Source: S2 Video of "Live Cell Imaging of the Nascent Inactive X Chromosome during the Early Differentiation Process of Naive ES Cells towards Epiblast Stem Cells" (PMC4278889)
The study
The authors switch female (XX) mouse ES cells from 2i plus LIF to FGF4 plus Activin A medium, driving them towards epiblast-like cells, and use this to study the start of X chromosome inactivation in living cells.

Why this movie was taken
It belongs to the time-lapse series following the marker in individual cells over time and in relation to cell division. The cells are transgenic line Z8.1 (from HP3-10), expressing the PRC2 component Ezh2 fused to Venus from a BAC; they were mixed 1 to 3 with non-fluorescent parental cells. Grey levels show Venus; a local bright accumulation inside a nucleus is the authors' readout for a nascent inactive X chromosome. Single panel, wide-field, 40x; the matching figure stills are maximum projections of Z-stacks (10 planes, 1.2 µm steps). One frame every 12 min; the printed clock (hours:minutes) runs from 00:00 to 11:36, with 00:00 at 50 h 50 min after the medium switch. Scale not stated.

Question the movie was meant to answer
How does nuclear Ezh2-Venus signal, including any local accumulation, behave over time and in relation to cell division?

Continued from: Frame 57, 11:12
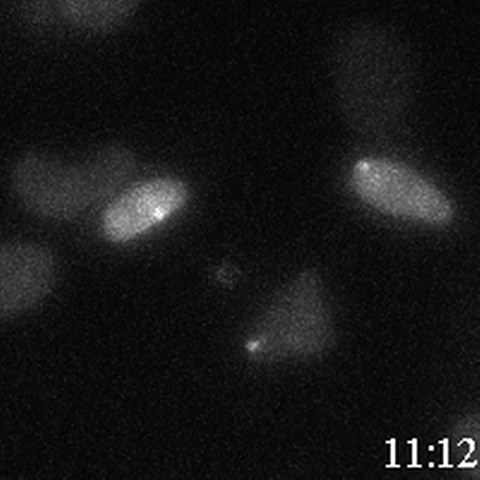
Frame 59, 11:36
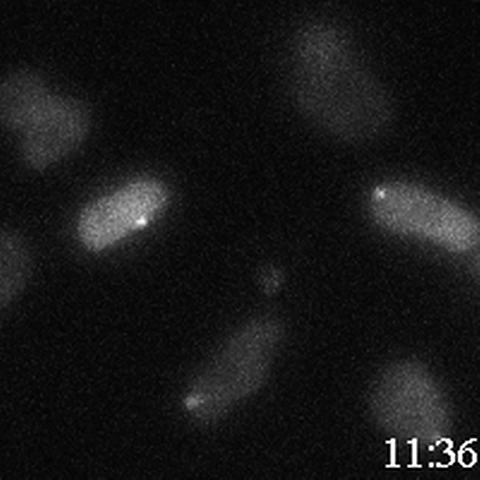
The sisters hold their Ezh2-Venus accumulations to the end of the movie, about 2.8 hours after they were first seen apart. Their foci now stand nearly twice as far above the surrounding nuclear signal as at 09:00, while total nuclear Venus has risen by only about a quarter to a third, so PRC2 enrichment has probably deepened during G1. They are separating again as the right daughter's nucleus broadens and then elongates, yet its focus stays at the end facing its sister. The left daughter's focus looks slightly internal at 11:24 and is back at the edge by 11:36, probably through turning of the nucleus or territory.

The triangular interphase nucleus bends and straightens into a rod, carrying its focus at one end. The focus is softer by 11:36, but depth could explain that. A newly entered lower nucleus shows no accumulation, though the clock hides part of it.

Across this lineage, PRC2 enrichment was lost at two mitoses, rebuilt in all four daughters, and kept through one followed interphase. The mark therefore seems to be inherited by renewed recruitment rather than continuous Ezh2 enrichment; probably Xist and H3K27me3 guide it, but neither was imaged, nor was silencing itself.

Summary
Differentiating XX cells begin silencing one X. In other work, Xist brings PRC2 to that chromosome, and its subunit Ezh2 deposits H3K27me3. Here Ezh2-Venus fills the nucleus and is further concentrated at what is probably the nascent inactive X.

One lineage was followed through two divisions. The mother's accumulation was present at 00:12 and gone by 00:24, and two daughters were separate by 00:48. Ezh2 had returned to both nuclei by 01:00, but local foci reappeared only later: persistently from 01:48 in the lower daughter and distinctly by 02:24 in the upper. The upper daughter kept its focus to 05:12, then was lost when the whole field shifted. The lower kept its focus through squeezing and rounding until 08:24, lost it by 08:36 and had divided by 08:48. Both new daughters showed foci at 09:00 and kept them to 11:36, with their contrast nearly doubling.

The local PRC2 enrichment therefore probably dispersed at mitosis and was rebuilt in G1, while staying on a deformable chromosome territory during interphase. Whether Ezh2 left mitotic chromosomes altogether is not shown; in other ES cells PRC2 remains on them (PMC7431861), and in female pre-B cells it is not enriched on the mitotic inactive X (PMC12431858). Neighbouring nuclei varied, some without a detectable accumulation.

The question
The movie answers this clearly for one lineage and partly for the population. Nuclear Ezh2-Venus became diffuse as the cell rounded for mitosis, then concentrated in the daughter nuclei. The local accumulation disappeared just before separation in both divisions (00:12 to 00:48 and 08:24 to 08:48), returned in all four daughters (01:36 to 02:24 and 09:00 to 09:24), and persisted through the interphase of the lower daughter, apart from brief weak frames attributable to orientation, focus or overlap.

Twelve-minute sampling blurs the exact timing. Venus alone does not identify the chromosome as X, and the first appearance of a focus in a cell that lacked one was not convincingly captured.

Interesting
1. The focus returned about an hour or more after the first separation was seen, but within 12 minutes after the second. In S3 Video from the same study, foci likewise reappeared about 70 minutes after a first division, but within 12 minutes in one daughter of the next. H3K27me3 might build up with each cycle, or Xist might re-coat faster; Xist itself is lost from the inactive X by telophase in pre-B cells (PMC12431858). My confidence is low to moderate, because there are two lineages, focus varies, and the second pair here also held about 30% more Ezh2-Venus. Timing many pedigrees with finer Z-stacks, a chromatin marker and labelled Xist would test it.

2. Foci usually stayed at or near the nuclear edge, even as nuclei squeezed and stretched (06:36 to 07:24). Tethering to the lamina could hold the territory there. Persistence is well supported, but tethering is a guess, since projection hides depth. Imaging a lamina marker in 3D, with or without disrupting the Xist–lamin B receptor interaction, would test it.

3. In both pairs the sisters' foci began on facing sides. The second pair's stayed there from 09:12 to 11:36, within about 50° of the sister direction. The first pair's did so from 01:48 to about 03:36, after which the lower daughter's focus swung away and pointed opposite by 05:00. Mirror-like chromosome placement at mitosis may persist into G1 and then be scrambled as nuclei turn. My confidence is moderate for the pattern but low for its generality, because there are only two pairs, from one lineage, and the pair in S3 Video carried its foci along one flank. Measuring angles in many sister pairs against randomised orientations, with an X-linked DNA tag, would test it.

